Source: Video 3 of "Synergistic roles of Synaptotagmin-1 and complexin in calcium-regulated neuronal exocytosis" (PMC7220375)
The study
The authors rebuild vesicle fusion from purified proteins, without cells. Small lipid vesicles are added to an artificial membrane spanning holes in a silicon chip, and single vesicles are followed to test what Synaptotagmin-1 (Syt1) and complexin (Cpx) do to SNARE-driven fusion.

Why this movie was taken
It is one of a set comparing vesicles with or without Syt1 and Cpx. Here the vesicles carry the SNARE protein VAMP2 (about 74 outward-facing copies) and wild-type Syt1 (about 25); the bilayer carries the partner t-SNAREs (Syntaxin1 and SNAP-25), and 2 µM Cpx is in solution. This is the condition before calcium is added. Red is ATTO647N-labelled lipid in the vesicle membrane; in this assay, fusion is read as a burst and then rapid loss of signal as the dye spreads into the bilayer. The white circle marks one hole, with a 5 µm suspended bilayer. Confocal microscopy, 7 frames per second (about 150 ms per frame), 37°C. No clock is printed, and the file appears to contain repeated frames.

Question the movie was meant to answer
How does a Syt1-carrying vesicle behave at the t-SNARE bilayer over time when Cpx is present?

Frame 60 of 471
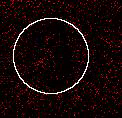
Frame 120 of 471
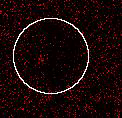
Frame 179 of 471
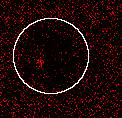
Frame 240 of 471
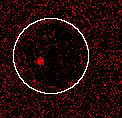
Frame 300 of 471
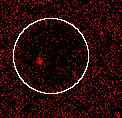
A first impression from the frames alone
A docked vesicle stays almost motionless on a free-standing fluid bilayer. Seen: the ATTO647N spot stays within about 0.2 µm of one site for about 14 s, and within about 0.1 µm once the signal is strong. Known: lipids in similar suspended bilayers diffuse at about 2 µm²/s, and v-SNARE-only vesicles wander. Blocking fusion does not by itself explain loss of lateral motion, because a few SNARE or Syt1 tethers should slide with the lipid. Inference: Syt1 with Cpx may gather many contacts, clustered Syt1 or t-SNARE assemblies into a slow patch under the vesicle. A local defect or bilayer-bound aggregate could also trap it.

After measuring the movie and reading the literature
Docked vesicle is pinned, as already reported
With Synaptotagmin-1 and complexin both present, the one docked vesicle in this movie stays at one spot on a membrane whose lipids are fluid; the authors report exactly this, and their 2019 paper already proposed that Synaptotagmin oligomers grip the membrane at many points.

What cannot be tested here comes first: no movie labels Syt1 or syntaxin, and none shows photobleaching at the docking site, so the cause of the arrest is inferred.

What is seen is simple. A synaptic-like vesicle lands on a free-standing membrane and stays. With repeats removed (about 111 distinct images), the one settled vesicle scatters by 0.03-0.04 µm from frame 116 on, which limits its diffusion to below about 3e-4 µm²/s. The arrest is not perfect: a creep of about 0.008 µm/s in one direction is detectable, and drift of the hole edge explains it only in part. Tracking has a gap at frames 95-112, when the background dims as well. One vesicle or two moved nearby just before the spot settled.

Video 5, the only other movie with both proteins, agrees: 5 of 5 fitted spots stay put before calcium, 3 of them bright enough for tight limits. The two vesicles lacking complexin or Syt1 wander at roughly 1-2 µm²/s. Video 1 could not be tracked.

Lipids are very probably fluid. The authors checked by photobleaching, and in Video 5 dye leaves the vesicles and spreads through the hole over 2-3 s after calcium. That does not show that t-SNAREs move freely under a docked vesicle.

The reader's inference of many contacts through clustered Syt1 is in print. The 2019 paper from the same group found vesicles frozen on a fluid bilayer, mobile ones when oligomers were broken, and immobile ones with Syt1 but no VAMP2. Results against it as the full story: at normal VAMP2, Syt1 alone leaves about 80% mobile; complexin with a DNA-imposed delay gives mostly immobile vesicles without Syt1; oligomer mutants stay docked with complexin. I infer that Syt1 and arrested SNAREpins both supply contacts, about 60% likely. A rim-linked aggregate remains possible, since spots crowd the rims in one supplement.

The source paper reports the observation. Video 3's legend says 'immobile docking', the text says all such vesicles were immobile, and figure supplements show fixed spots for 10 s and about 45 min. Later papers repeat it.

What is left as new is a diffusion limit, and the thought that so complete an arrest may need a static anchor. That is weak and untested. As a finding, this is the authors' own result, confirmed and measured.

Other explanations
1. Local defect, or aggregate linked to the rim (about 20%). For: D below 3e-4 µm²/s is lower than expected for a free patch tens of nm wide in a fluid film (inference from established Saffman-Delbrück theory, not tested); t-SNARE aggregates and stuck vesicles occur at hole edges, and Fig 3-figure supplement 2 shows many spots around rims. Against: in Video 5, 3 bright central spots are pinned 1.4-2.5 µm apart; the papers report all, or >95%, of vesicles immobile in this condition, with edge vesicles excluded.
2. Arrested SNAREpins alone pin it, Syt1 only buying time (about 15%). For: the DNA-delay result. Against: Syt1 vesicles without VAMP2 are also immobile.
3. Whole bilayer not fluid (about 3%). For: no FRAP at this site or after docking. Against: FRAP and some t-SNARE mobility checks; after calcium in Video 5 dye leaves the spots over about 0.5-0.7 s and fills the hole over some 2-3 s. That shows lipid, not t-SNARE, mobility, and after calcium.
4. Artefact: repeats, drift or hot pixel (under 2%). Against: 111 distinct images, arrival during the movie, spot sigma 0.17 µm, moving controls detected.

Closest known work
Nearest: PMC6349546 (FEBS Lett 2019, opened): same assay, vesicles 'frozen in place' on a bilayer with lipid D 2.2 µm²/s; F349A vesicles diffuse; Syt1-only vesicles immobile; cause ascribed to Syt1 oligomers through many PIP2 contacts. Differs: low VAMP2 (about 13), no Cpx.
PMC7220375 (source, opened): same movie, same statement.
PMC9020821 (eLife 2022, opened): >95% of Syt1-vSUV + Cpx immobile; mostly immobile also with DNA delay instead of Syt1.
PMC10450444 (PNAS 2023, opened): docked vesicles turn from mobile to immobile over about 0.25-2 s; lipid D 3.8, protein D 1.7 µm²/s; adds Munc13, Munc18, DAG.
PMC11685451 (Nat Commun 2024, opened): about 95% of Syt1/VAMP2 vesicles immobile with Cpx.
PMC8517973 (opening of abstract only, not opened): diffusion of tethered liposomes.
Left as new: only a numerical upper limit on diffusion, from one movie plus Video 5.

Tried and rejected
Repeated frames as the cause: removed, still immobile. Undocking at frames 95-112: background dims too, spot returns. Stage drift as the source of the creep: only partly fits, x disagrees. Common motion in Video 5: pair correlations -0.15 to 0.13. Position jumps up to about 0.34 µm in Video 5 fits fall mostly at or after calcium: restricted to earlier frames, 0 of 85 images exceed 0.25 µm for each of 3 bright spots, 1 and 5 for the two faint ones. Video 1 as a control: not reliably trackable. Other brief spots (frames 266, 386, 390) appear in one image each, read as passing vesicles.

